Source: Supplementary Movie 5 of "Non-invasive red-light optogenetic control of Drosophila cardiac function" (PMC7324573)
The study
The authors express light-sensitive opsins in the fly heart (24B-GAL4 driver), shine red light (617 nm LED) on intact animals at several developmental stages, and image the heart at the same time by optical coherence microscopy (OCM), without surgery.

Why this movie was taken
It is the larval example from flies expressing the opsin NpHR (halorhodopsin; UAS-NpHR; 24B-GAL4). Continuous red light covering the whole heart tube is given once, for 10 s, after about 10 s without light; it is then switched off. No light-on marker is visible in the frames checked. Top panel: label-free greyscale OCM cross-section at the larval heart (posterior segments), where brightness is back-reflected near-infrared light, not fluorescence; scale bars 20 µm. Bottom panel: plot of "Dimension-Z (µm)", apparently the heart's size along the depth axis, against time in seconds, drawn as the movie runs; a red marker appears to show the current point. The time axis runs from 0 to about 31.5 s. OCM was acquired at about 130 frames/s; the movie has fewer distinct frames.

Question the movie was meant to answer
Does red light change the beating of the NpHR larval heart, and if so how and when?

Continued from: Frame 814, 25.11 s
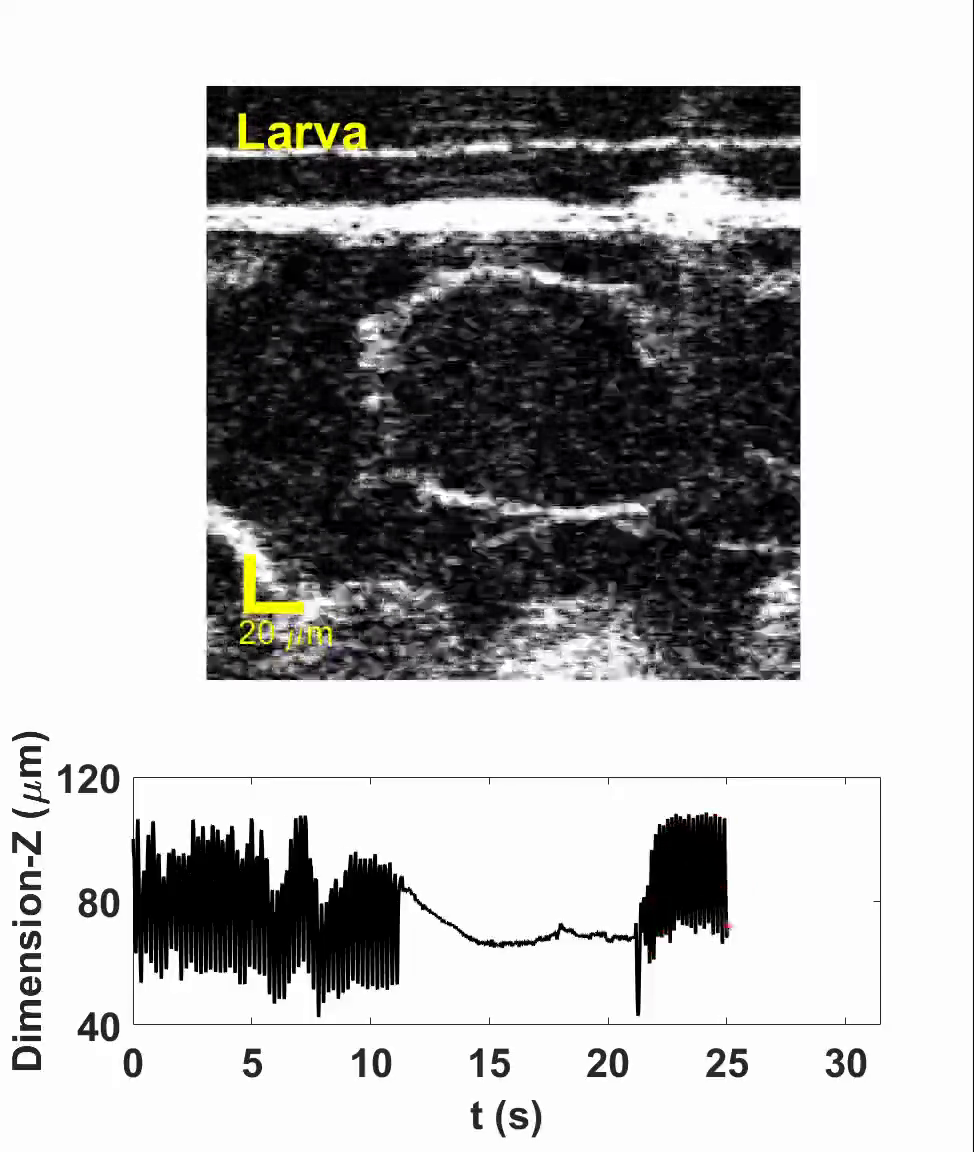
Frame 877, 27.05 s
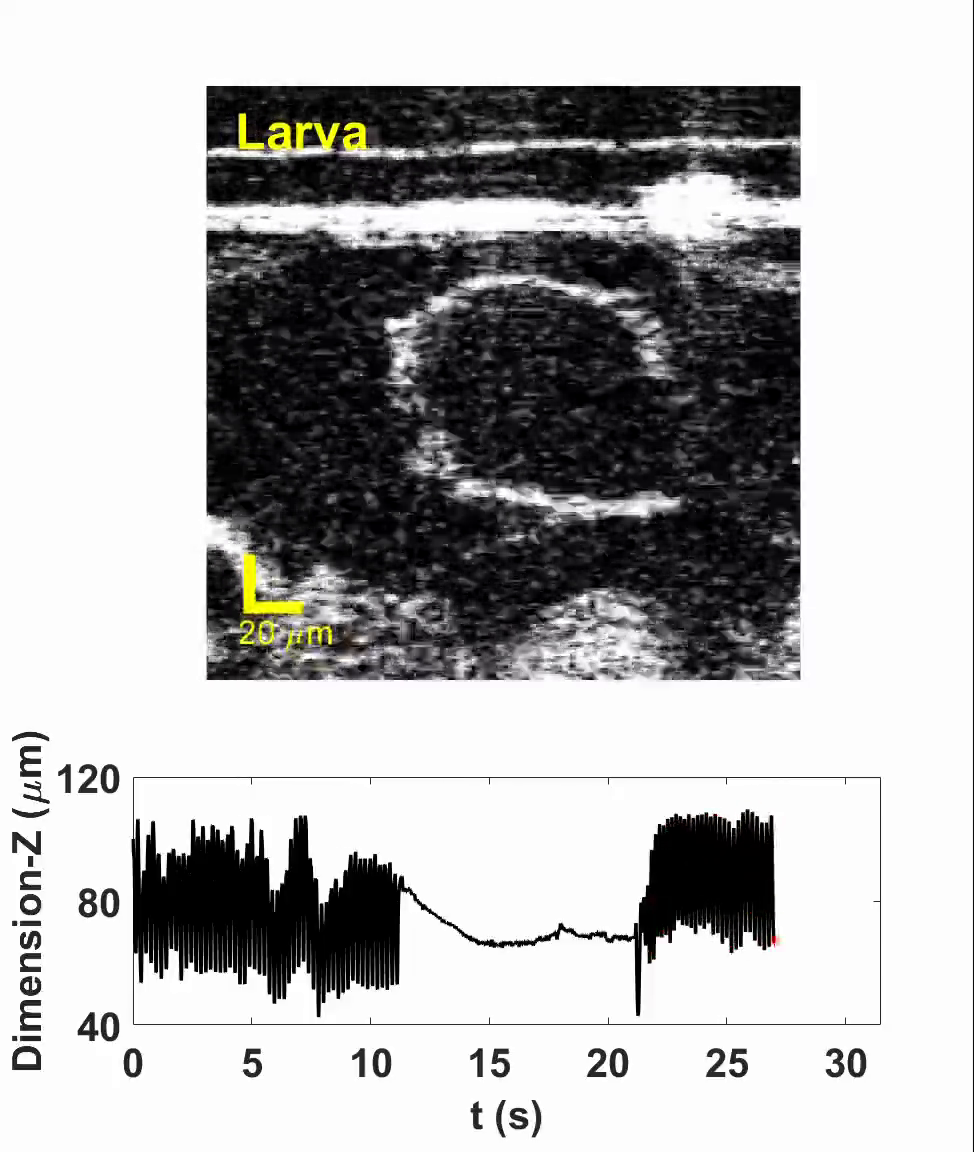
The larval heart keeps beating without a pause about 6 s after light-off, and its rate has nearly come down to the dark value, from about 5.15 to 4.96 beats per second against 4.8. It also tends to empty further with each beat. Depth peaks dip briefly to about 103-105 µm and recover to 107-109 µm, while troughs fall from about 70-73 to 64-66 µm, rise to about 71 µm near 26 s, then return to 65-68 µm. At the deeper troughs, depth shortening is roughly 40%, the lower edge of the pre-light range. The incomplete emptying was therefore at least partly temporary. Emptying improves as the beat slows, which would fit longer cycles or recovering contractility as ion gradients reset after NpHR pumping, but the return of high troughs near 26 s shows that changing load matters too. Small shifts of the section could mimic part of the change.

The cardiomyocytes still swing between compact, thick-walled rings (25.45 and 26.40 s) and large, thin-walled lumens reaching close to the cuticle and deeper tissue (25.76 and 26.74 s). At 27.05 s, just past a trough, the tube remains fairly compact as it probably starts to reopen.

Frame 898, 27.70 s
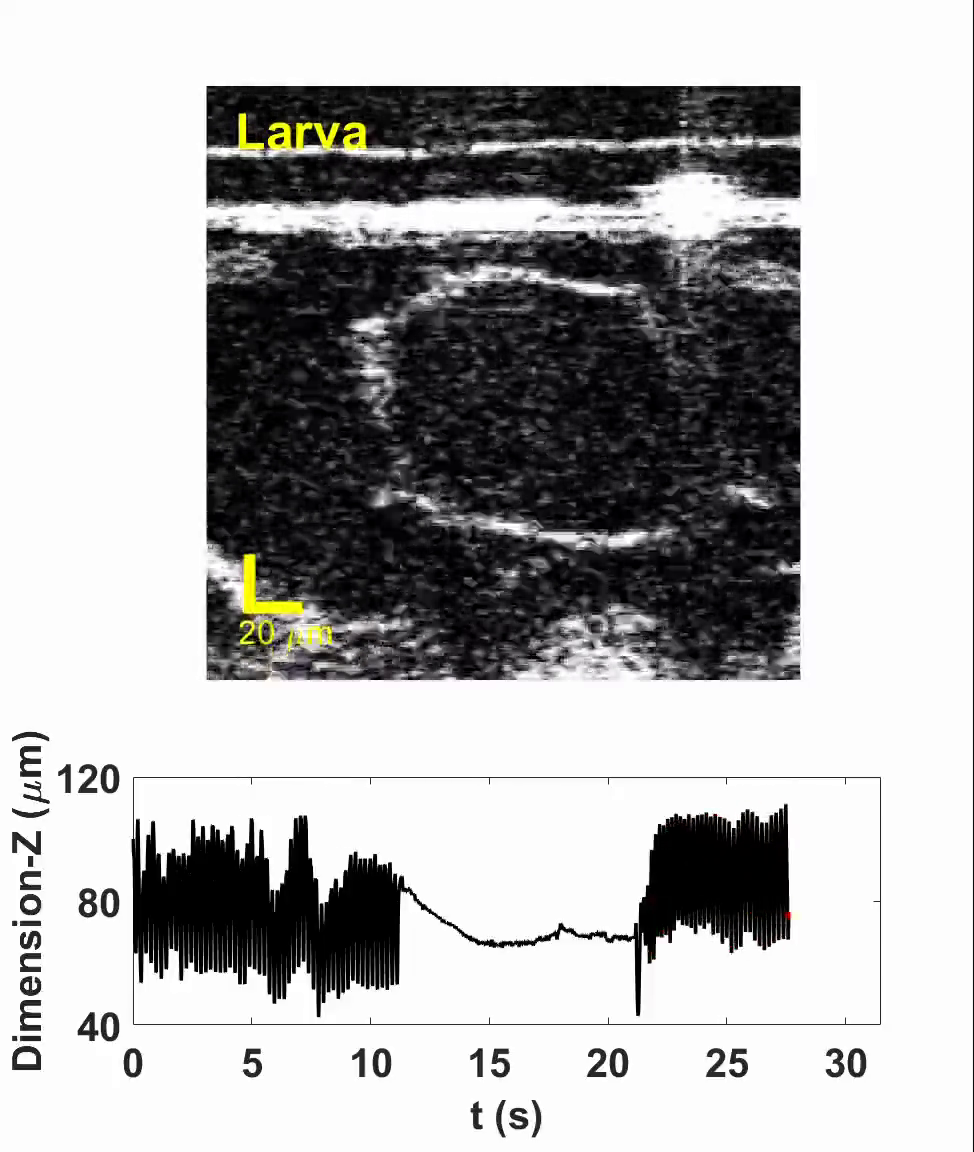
The larval heart keeps a regular, vigorous beat about 6.5 s after light-off. Its rate is now about 4.95 beats per second, within about 3% of the dark baseline, so the overshoot that followed the light has almost gone. Peaks climb from roughly 107 to 111 µm, the deepest yet, while troughs hold near 68 µm. Filling has probably risen a little and ejection has kept pace, leaving depth shortening near 40%. This could be ordinary variation in loading like that seen before light.

The cardiomyocytes now show their shape sequence within what are probably single beats, not only across different ones. From 27.27 to 27.36 s the flank draws in and the tube rounds while depth rises from about 97 to 105 µm, so circumferential shortening begins before depth falls. From 27.61 to 27.70 s the heart passes through its trough and widens, with the corner drawn out, although depth is only about 75 µm. This supports sideways-first reopening by recoil and lateral attachments.

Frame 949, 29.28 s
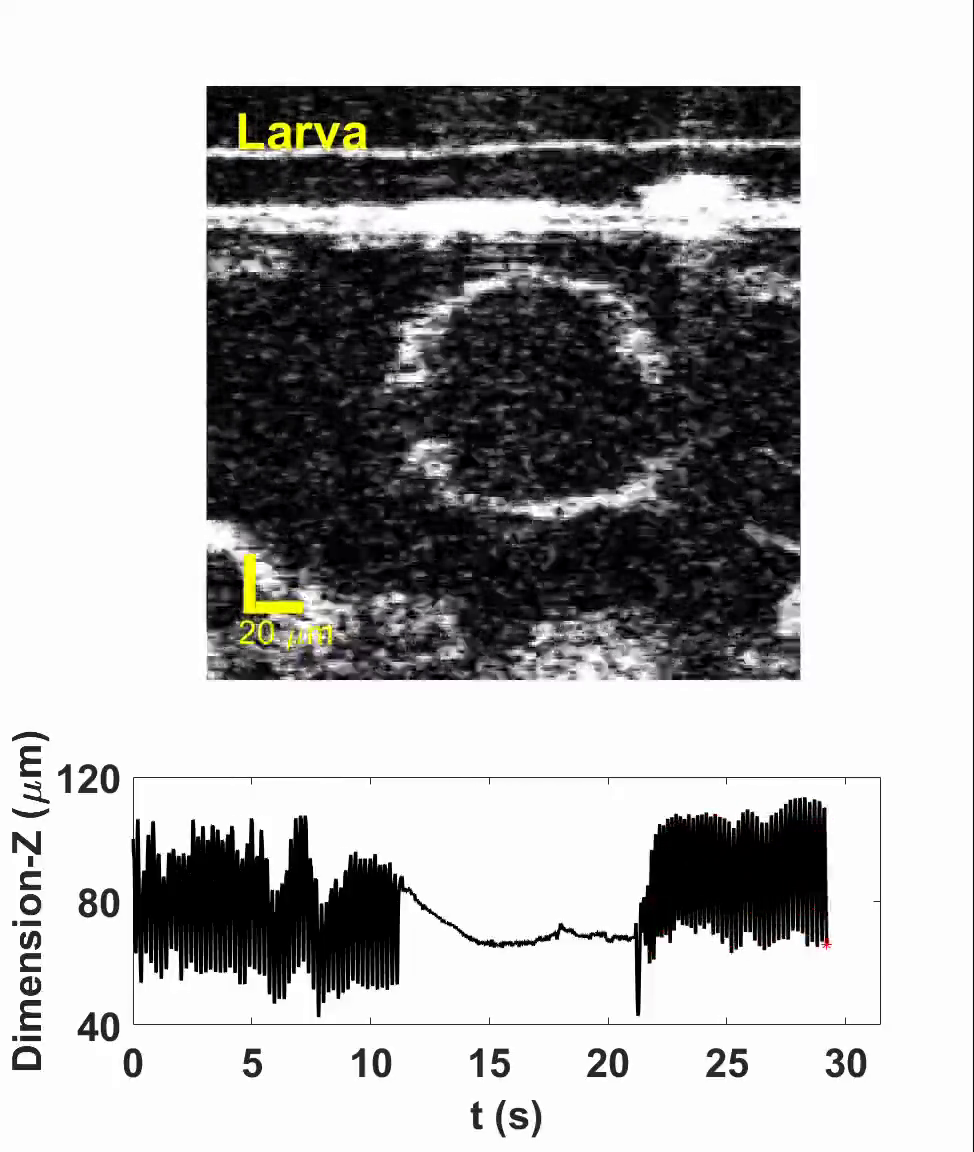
The larval heart keeps beating without a pause about 8 s after light-off; its rate has come back to the dark baseline, about 4.85 beats per second, and its pumping excursion is close to the strongest seen before light. Depth peaks rise to about 113 µm, then ease to 110-111 µm, while troughs rise to about 71 µm near 28 s and then deepen to 65-66 µm. The later beats therefore shorten depth by some 45 µm, or just over 40%, within the dark baseline range. Stronger ejection from a fuller heart would fit, possibly through stretch-dependent force, but a shifted section could contribute. The heart still measures larger than before light, so rhythm and stroke have recovered more fully than its filling level, though the displaced trachea warns that this is not quite the same body posture or section.

The cardiomyocytes show vigorous contraction and relaxation: the lumen nearly reaches the cuticle and deeper tissue at 28.75 s, then is a thick-walled ring near end-systole at 29.28 s. The floor is pointed downward in mid-contraction (28.23 and 29.03 s) but rounded at the trough, so any tethering pull probably does not limit final emptying.

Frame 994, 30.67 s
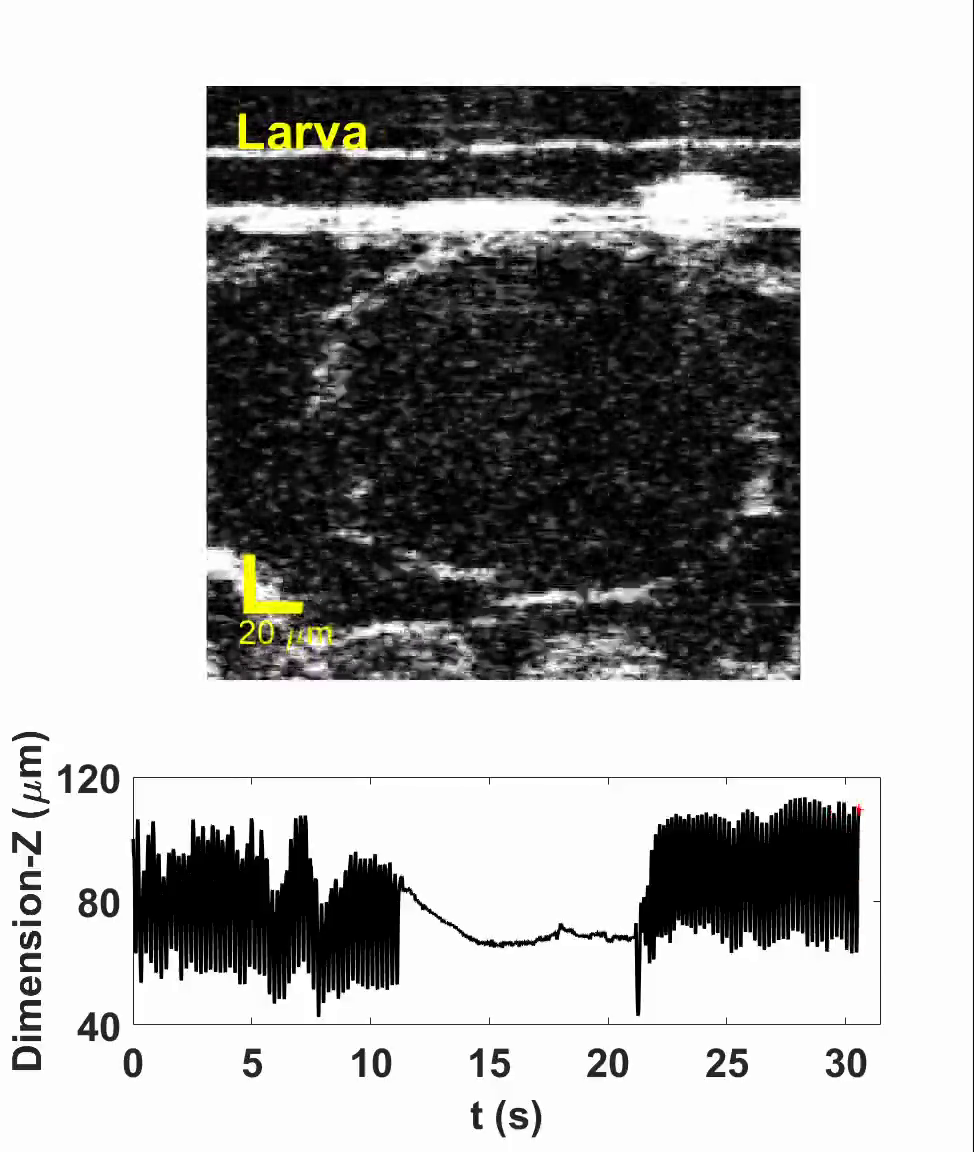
The larval heart still beats without a pause about 9.5 s after light-off, at about 4.8 beats per second, the dark rate. Its emptying varies from beat to beat: troughs touch about 64 µm, rise to 68-69 µm before 30 s, then settle near 64 µm, while peaks stay around 108-111 µm. Depth shortening at the end is a little over 40%. The latest troughs lie closer to the 57-60 µm of the first seconds of darkness, so part of the post-light offset in size may be fading. Recovering contractility or ordinary loading changes could both explain it.

The cardiomyocytes again draw in the flanks before depth falls: at almost equal depth (105-107 µm), the tube is broad with a drawn-out corner at 30.20 s but narrower and rounder at 30.45 s. These views come from different beats.

Overall, red light stopped this NpHR heart within about one beat, held it relaxed for 10 s and released it within 0.1 s, after which the beat ran fast and took about 7 s to return to its dark rate. That fits reversible hyperpolarization with a rebound, although no opsin-free control is shown here.

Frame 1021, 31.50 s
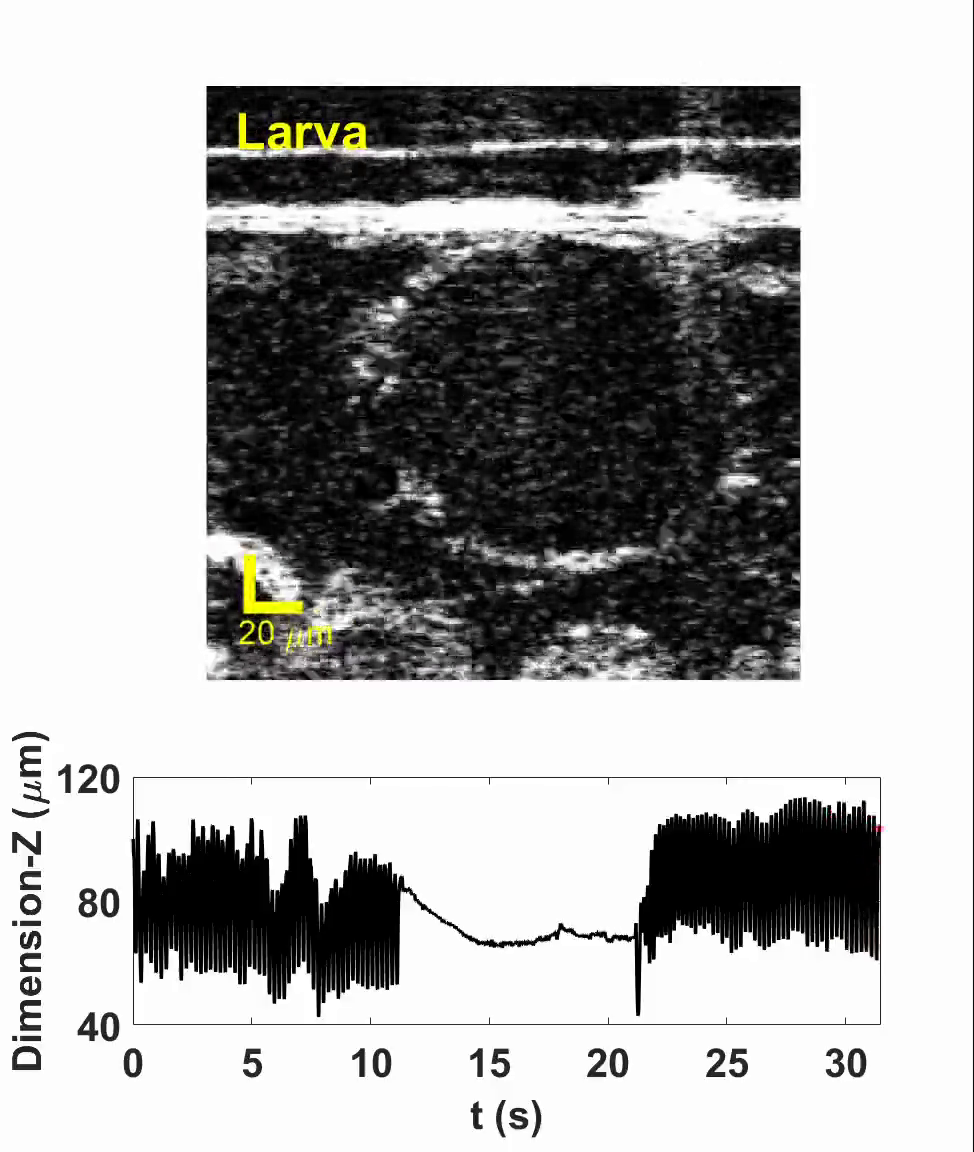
The larval heart is still beating without a pause when the recording ends, about 10 s after light-off, so it has now been free of light for as long as it was held in arrest. Its rate is about 4.7 beats per second, no longer faster than in the dark. Systole keeps emptying it a little further, with the latest troughs near 61 µm, while peaks ease from about 112 to 107 µm. Depth shortening is therefore about 43-45%, well inside the dark baseline range, and both troughs and peaks are now close to those of the strong early dark beats. Recovering contractility or a falling load could explain this.

The cardiomyocytes form thick-walled rings near end-systole at 30.94 and 31.38 s, with broad lumens between them. At nearly the same depth, about 104 µm, the tube is wide with a drawn-out corner at 31.22 s but narrower and rounder at 31.50 s. The last frame thus probably catches early systole, with circumferential shortening already under way before much depth is lost.

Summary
The larval heart is a thin-walled muscular tube that fills with hemolymph in diastole and squeezes it out in systole. In other work, its rhythm arises in the heart muscle itself (PMC4758921). In darkness (0 to about 11.1 s) it beat steadily at about 4.8 Hz, shortening in depth by about 40-50%. Two spontaneous shallow spells, from about 5.6 s and 7.5 s, changed depth far more than width and left the rate alone, so they probably reflected filling or outside pressure.

After the light marker appeared (between 11.12 and 11.18 s), the next beat was missed and the cardiomyocytes stayed relaxed for 10 s. The slack tube shrank from about 84 to 66 µm deep by roughly 15 s, then drifted slightly. NpHR probably held the cells below threshold by pumping in chloride.

When the marker disappeared (between 21.19 and 21.25 s), the heart was contracting within a tenth of a second. It refilled over about 1.5 s and beat without a pause until 31.50 s. The beat overshot to about 6.1 Hz and slowed smoothly to its dark rate by about 28-29 s, while depth measured slightly larger than before.

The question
Yes: red light stopped the NpHR larval heart, reversibly, and a fast beat followed. The movie answers the effect and its timing clearly, but the mechanism only partly. Beating continued to about 11.1 s; the missed beat shows at 11.49 s, sustained diastolic arrest at 12.23, 16.21 and 20.20 s, the first systole at 21.25-21.31 s and renewed, faster rhythm by 22.98 s. None of the dark-period shallow spells included a pause, so chance is a poor explanation. The wide, thin-walled lumen shows arrest in relaxation, as hyperpolarization predicts. Membrane voltage was not measured, no opsin-free control is shown, and this is one trial in one animal and one section. In other work, with the same driver and a related NpHR line, yellow light stopped larval hearts while the undriven line did not respond (PMC6789470).

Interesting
1. The arrested heart slowly emptied instead of staying at full diastole, its visible lumen losing about a sixth of its area between about 12 and 15 s. Beating may therefore keep it stretched beyond its passive size. The shrinkage is clear in this section; the cause is uncertain. In the first second of light deeper tissue also rose by about 35 µm and the probable trachea moved outward, perhaps because 24B-driven body-wall muscle relaxed. Volumetric OCM during arrest, with and without cut alary muscles or NpHR restricted to the heart, could separate drainage, recoil and body-wall effects.

2. The heart restarted fast, about a quarter above its dark rate, and took some 7 s to settle. Its first beat squeezed to about 44 µm, then peaks and troughs climbed. The rate overshoot is clear; its cause is not. Rebound excitability or chloride loading could drive it, since chloride's equilibrium potential lies above rest in larval fly muscle (PMC6789470). In early pupae of the same study, overshoot is reported after 5-20 s of light but not after 1-2 s, which suggests something builds up during light. Varying light duration in larvae while imaging voltage and calcium would test this. The larger size afterwards is less certain, because the trachea never returned to its earlier place.

3. The heart narrows before losing depth, and widens before deepening. Averaged over many beats, the flank at equal depth lies about 20 µm further out during reopening than during contraction, before and after light alike. The loop is clear for the one flank that could be followed; its cause is uncertain, though lateral attachments may shape each beat. Depth alone therefore misstates ejection. Full-rate tracing of width, depth and area, before and after alary-muscle ablation, would test it.

